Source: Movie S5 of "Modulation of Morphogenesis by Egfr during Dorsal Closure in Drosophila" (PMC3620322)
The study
The authors ask what role the receptor Egfr plays in dorsal closure of the Drosophila embryo, when the epidermis of the two sides meets over a dorsal opening covered by the amnioserosa, an extra-embryonic single layer of large flat cells. Germband retraction comes just before dorsal closure.

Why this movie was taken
It is part of the live description of Egfr mutants, for comparison with embryos carrying the same marker without the Egfr mutations. The embryo carries two different loss-of-function alleles, Egfr1a15 (severe) and EgfrH25 (strong, slightly less severe). Ubi-DEcadherin-GFP (shown in grey) marks cell outlines. Single panel, whole embryo, viewed on its dorsal surface; time-lapse confocal with a 20X objective, mounted in a hanging drop to avoid compression. The frames carry no clock, scale bar or orientation label, and the frame interval is not stated.

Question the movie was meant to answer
How do the amnioserosa, the epidermis, the head and the overall shape of the embryo behave over time when Egfr function is strongly reduced?

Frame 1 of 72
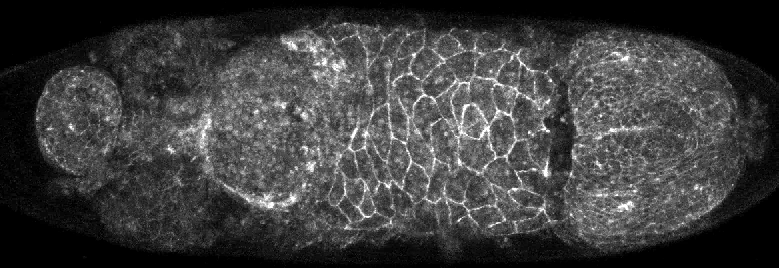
Before dorsal closure, the embryo's back is covered by the amnioserosa, a single sheet of large flat cells joined by the E-cadherin junctions that this GFP reports. Normally germband retraction brings the tail to the posterior end. The amnioserosa cells then contract their apical surfaces and ingress, while an actomyosin cable at the epidermal edge and zippering at the corners bring the two flanks together. The head folds inward over the same period. Egfr relays growth-factor signals that, in other fly tissues, support cell survival and fate, so strong loss could harm the amnioserosa, the epidermis or both.

Closure has not progressed here. The amnioserosa still lies broadly exposed, its cells outlined by mostly continuous junctions, some slack and curved rather than taut. One small, brightly bordered cell might be contracting or leaving the sheet, but a single frame cannot show which. A small-celled, folded block, probably the tail end of the germband, abuts the amnioserosa across a dark cleft, so retraction may be unfinished. At the other, presumably head, end, the anatomy is already abnormal: a small rounded body sits apart from a larger granular mass, perhaps bulging yolk with its covering. Whether the cleft is a fold or a tear is unclear.

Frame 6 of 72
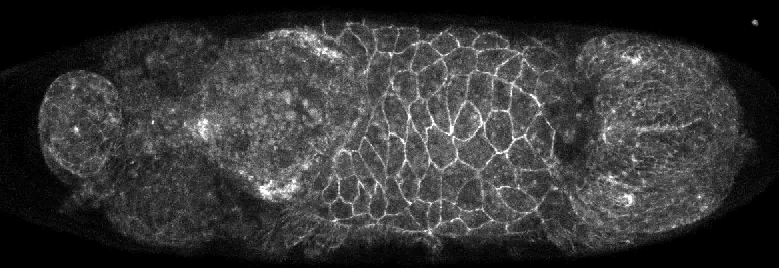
Germband retraction appears to be still finishing. The front edge of the tail block draws back from the amnioserosa while its far end barely moves, so the block shortens and its edge becomes notched near the midline. The cleft widens and fills with faint signal instead of staying black, which favours a deepening fold over an open tear, though the focal plane could contribute.

The amnioserosa remains one coherent sheet, without visible loss of area. Many slack junctions become straighter and the cells more polygonal, probably because the retracting germband and the cells' own actomyosin put the sheet under more tension. The brightly bordered cell persists at a similar size, so it has not ingressed.

Toward the head, the granular mass loses its round outline and tapers forward, while the bright tissue at its rim gathers into one anterior and two lateral clumps. This could be epidermal edge cells bunching around bulging yolk, but E-cadherin alone cannot identify them.

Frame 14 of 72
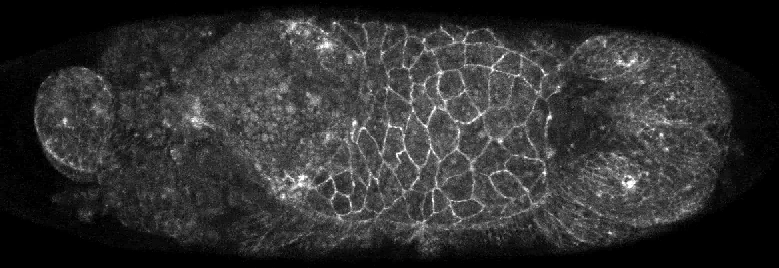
The tail tissue is still remodelling more than the amnioserosa is closing. The cleft extends backward along the midline of the tail block, whose far end also becomes indented, leaving two lobes, each with one bright focus. This fits continued germband retraction and folding around a deepening furrow, though the foci are only tentatively the posterior spiracles forming.

The amnioserosa loses little area and stays connected. Its posterior border rounds into a smooth arc, which suggests tension along that margin. An actomyosin cable could do this, but E-cadherin does not report it. The arc continues into a clearer edge along one flank, but head, amnioserosa and tail all shift sideways together over these frames, so the embryo is rolling and simply bringing that flank into view. Within the sheet, cell outlines shift and some junctions fragment, without net contraction; amnioserosa cells normally pulse before closure, but focus may contribute. I can no longer follow the brightly bordered cell confidently.

Toward the head, the granular mass spreads as one lateral clump moves back toward the amnioserosa and loosens. Its tissue is not drawing together over the probable yolk, and the rounded anterior body remains separate.

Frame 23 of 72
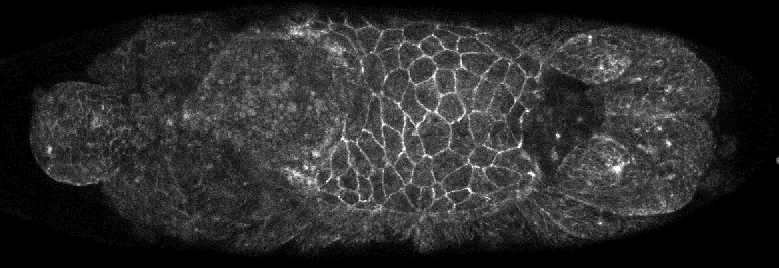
The posterior edge of the amnioserosa is gradually withdrawing from the tail rather than zippering with epidermis. The dark gap there widens by about half and sharpens, while the smooth arc at the margin breaks into an irregular border with short junctional ends. This weakens my frame 6 preference for a simple deepening fold; detachment or local loss of margin cells is now plausible, although a deep cleft lying out of focus remains possible. The bright puncta inside the gap could be cell remnants or migrating cells.

The rest of the amnioserosa remains cohesive. Its central cells look more compact and evenly polygonal, with mostly continuous junctions, so the earlier fragmentation was reversible. Modest contraction could pull on a weak posterior attachment, but reduced cell survival could also expose the gap.

Germband retraction has stopped: the tail no longer draws back, and its lobes, now rounder, begin to creep forward while their two bright foci move closer together. Toward the head, the anterior body broadens against the tissue behind it, while the granular mass stays broadly exposed between lateral clumps, without clear progress in head involution.

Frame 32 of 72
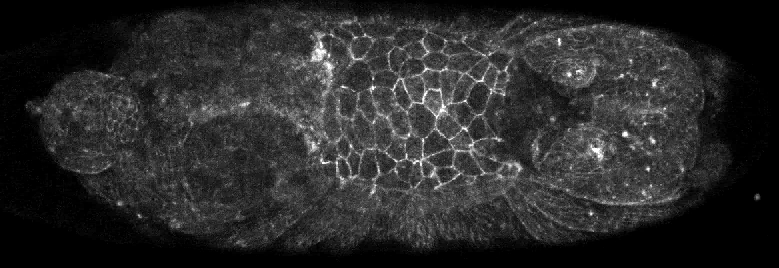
The amnioserosa is beginning to contract, at least locally. Near its centre, one cell gains diffuse apical signal and loses about a third of its area within a few frames, while junctions beside it draw into one bright, radiating vertex. That cell still has a closed outline next to the vertex, so it is constricting but has not left the sheet. Ingressing amnioserosa cells can leave such rosettes (PMC12402285), yet no departure is visible here. The sheet shortens slightly, and more of one flank's epidermis appears, its cells narrow and elongated toward the midline. Because head, amnioserosa and tail all shift the same way while the other flank barely moves, much of that gain is the embryo rolling.

At the front, the two clumps approach along the amnioserosa's border, which becomes straighter, while a bright midline ridge appears and the granular mass loses definition. Tissue may be folding over yolk, or the yolk sinking, so my frame 14 view of no drawing together needs softening. The anterior body now shows small epithelial outlines but still has not involuted.

The posterior gap persists without zippering while the tail moves forward. The tail lobes merge at their far end, and their foci approach each other and become whorled, strengthening the spiracle reading.

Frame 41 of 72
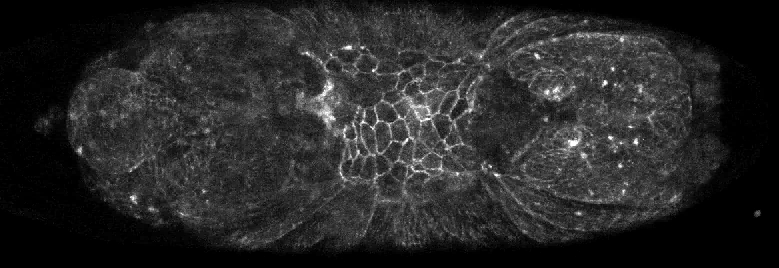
The amnioserosa is now contracting as a whole, not only locally. Its front and rear borders approach each other and many anterior cells become small and narrow. The bright central cell keeps shrinking beside the earlier rosette yet stays outlined for most of this time. The epidermis gains ground on both flanks, far more on one than the other, with cells elongated toward the midline, so rolling alone no longer explains the advance.

That contraction is not producing orderly closure. The tail follows the withdrawing amnioserosa forward but covers only about two-thirds of its distance, so the posterior gap widens slightly, and no zippering is visible there. Just behind the anterior border, junctions fade and a dark area grows, leaving a strip of cells along one flank nearly separated from the rest. This could be a tear or cell loss under tension, though sinking out of focus is possible.

At the front, the two lateral clumps and the midline ridge gather into one dense clump that then shrinks, while the granular mass does not reappear. The anterior body moves backward and broadens, shortening the embryo during the first half of this interval, but stays outside: compaction rather than head involution.

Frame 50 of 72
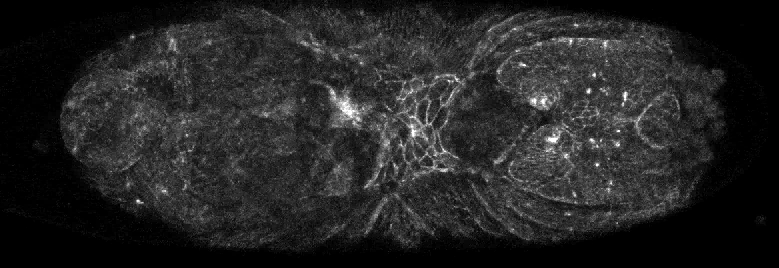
The amnioserosa is now failing as a sheet: it collapses rearward from its anterior side faster than the epidermis closes over it. Anterior cells narrow into a crowded, skewed band and their border retreats, while the rosette region becomes a dense knot with cells pulled long toward it. The strip along one flank fades to fragments instead of rejoining, supporting my frame 41 suspicion of tearing or cell loss. Probably actomyosin still contracts a sheet that has lost part of its anterior attachment; cell death could contribute, but this marker cannot show it.

The contraction gathers the epidermis lengthwise: on the opposite flank, folds converge like a fan on the sheet's corner, and no seam forms. The posterior gap persists.

The dense clump stops shrinking and follows the sheet backward, perhaps still tethered. The head remains uninvoluted, and the embryo's shortening has halted. Small cells and a ring-like outline become distinct in the tail, and granular bodies outside it may be shed cells.

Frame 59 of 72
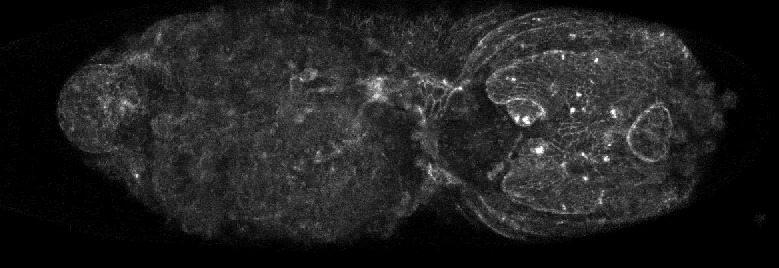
The amnioserosa now breaks down as a continuous sheet, leaving the dorsal opening unclosed. Its anterior cells crowd together and lose clear junctions first, leaving a narrow strip of cells stretched across the embryo. The middle of that strip then fragments, so recognisable cell networks survive mainly at the two lateral corners. Rounded bodies along the breaking edge could be dying or detached cells; continued contraction of weakened tissue probably contributes, but E-cadherin cannot separate rupture from death.

One flank's epidermis gives way abruptly. Around frames 53 to 57 its fan of folds loses its hold in front and swings back against the tail, as released tissue under lengthwise tension would, and the tail shifts sideways at the same time. A deep waist opens where the fan had been, although the epidermal edge beside the amnioserosa's corner holds its place. Granular material, probably yolk and internal tissue, bulges in front of this waist. The dense clump moves back and briefly draws out straight strands, supporting a tether, then dims.

The head remains outside and becomes rounder ahead of a narrowing neck. The tail lobes keep folding, one curling around its presumptive spiracle.

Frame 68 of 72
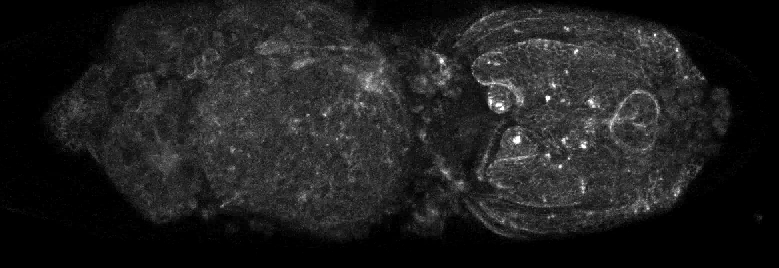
The remaining amnioserosa is reduced to two corner remnants, so nothing continuous spans the dorsal opening. At one corner the cells first draw together around a small ring of junctions, then crumple into a clump that keeps some bright junctions among rounded bodies. The opposite corner thins to a broken strand. Contraction followed by partial loss of adhesion fits this order; cell death is likely too, but E-cadherin cannot confirm it.

The anterior half is disintegrating as well. The epidermis of the other flank fades beside the waist, which deepens, and the tissue in front breaks into lobes around a large rounded mass, probably yolk or yolk-filled gut. The head extends slightly forward, then shrinks and dims without involuting, while the tail's brightness holds, so this is not bleaching. Bright strands regather on the mass's rear shoulder, so the dense clump was probably not lost when it dimmed earlier.

The tail epidermis, by contrast, keeps sharp junctions and continues shaping: one presumptive spiracle rounds into a knob and the other becomes bounded by a crease. Failure is therefore regional. In other Egfr mutant embryos the amnioserosa is the first to lose continuity and the epidermis then collapses from the head, a process that requires apoptosis (PMC10108703).

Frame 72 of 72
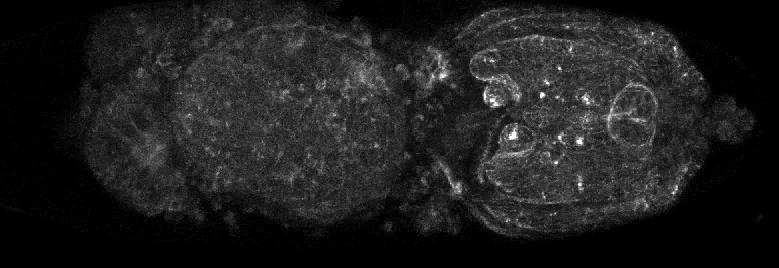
The front of the embryo goes on coming apart while the tail keeps shaping. The uninvoluted head, already dim, fades to its base within these few frames, leaving a blunt front; loss of the tissue is likely, though sinking below the focal plane could add to it. The large rounded mass expands forward into the remaining lobes and gains a thin, smooth outline, which favours yolk held in a sac or gut over loose debris. Its bright shoulder strands fade into diffuse signal.

The amnioserosa does not recover, but its junction-rich remnants persist at both corners, one sharpening into a small network.

In the tail, the second presumptive spiracle also rounds into a knob. The ring-like structure opens slightly wider around a clear central slit, perhaps the anal pads. Granular bodies protrude farther behind it, probably shed cells. With Egfr strongly reduced, the embryo thus ends with closure and head involution failed, yet its posterior epithelium still folding.

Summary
Dorsal closure normally couples amnioserosa contraction to epidermal advance and zippering, which requires a sheet that holds together and stays attached at its edges. The control embryo with the same marker shows this: its amnioserosa tapers to a point at each end and narrows to a straight seam. Times here are frame numbers, as the interval is unknown.

In this Egfr mutant, the tail is probably still retracting and folding at frames 1–14, beside a coherent, broad amnioserosa. By 23 a gap separates the amnioserosa from the tail, which then moves slowly forward until the end. Contraction begins around one constricting cell near 28–32 and spreads by 41, when many cells are small and both flanks have advanced. The sheet then loses its anterior side, collapses rearward by 50 and fragments by 59, leaving only corner clumps at 72. Contraction therefore outlasts the sheet's integrity, probably through tearing, cell death or both. One flank's epidermis lets go in front and swings back at about 53–57, opening a waist without a seam. The head stays outside, and the anterior half breaks into lobes around a probable yolk mass while the tail keeps sharp junctions and continues folding.

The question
The movie answers this partly. With Egfr strongly reduced, the amnioserosa contracts (32–41) but then disintegrates (50–72). The epidermis advances on both flanks by 41, though some earlier gain was the embryo rolling; it never zippers, and forms a waist by 59. The head remains an external body (1–59), never involutes, and is no longer distinct at 72. The embryo shortens by roughly a tenth, nearly all before about 37, then becomes constricted and its front breaks up.

These outcomes are clear, but their causes are not: E-cadherin reports neither death, myosin nor Egfr signalling, and focus may contribute to some losses. One embryo cannot establish how typical this is or which tissue needs Egfr.

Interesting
First, failure is regional: the tail epithelium keeps shaping at 59–72 while the front disintegrates. In other Egfr mutants, epidermal collapse starts in the head and is prevented by a deficiency that blocks apoptosis (PMC10108703), so anterior tissue may need Egfr more for survival here too, or may simply rupture first. The contrast is clear, its cause uncertain. A caspase reporter, and the same deficiency or p35 in this genotype, would help separate these.

Second, amnioserosa contraction precedes visible loss of its anterior side (32–50). Cells may retain force generation but lack secure attachment, or dying cells may drive the contraction. The rapid swing of the flank at 53–57 shows that the tissue was probably under lengthwise tension. I am moderately confident of the order. Myosin and caspase imaging, laser cuts at the anterior border, and amnioserosa-specific Egfr rescue could test this.

Third, part of posterior morphogenesis runs almost normally. The two spiracle foci draw together to about a quarter of their first separation, as they do in the control, and bright puncta appear in the tail by about 20, much like those across the control epidermis, perhaps sensory organs. Yet from about frame 20 the tail moves forward by roughly a sixth of the embryo's length, whereas the control's spiracles move backward. Loss of resistance from the failing front may let the tail advance, which is a guess. Cutting the control amnioserosa early and watching the tail would test it.

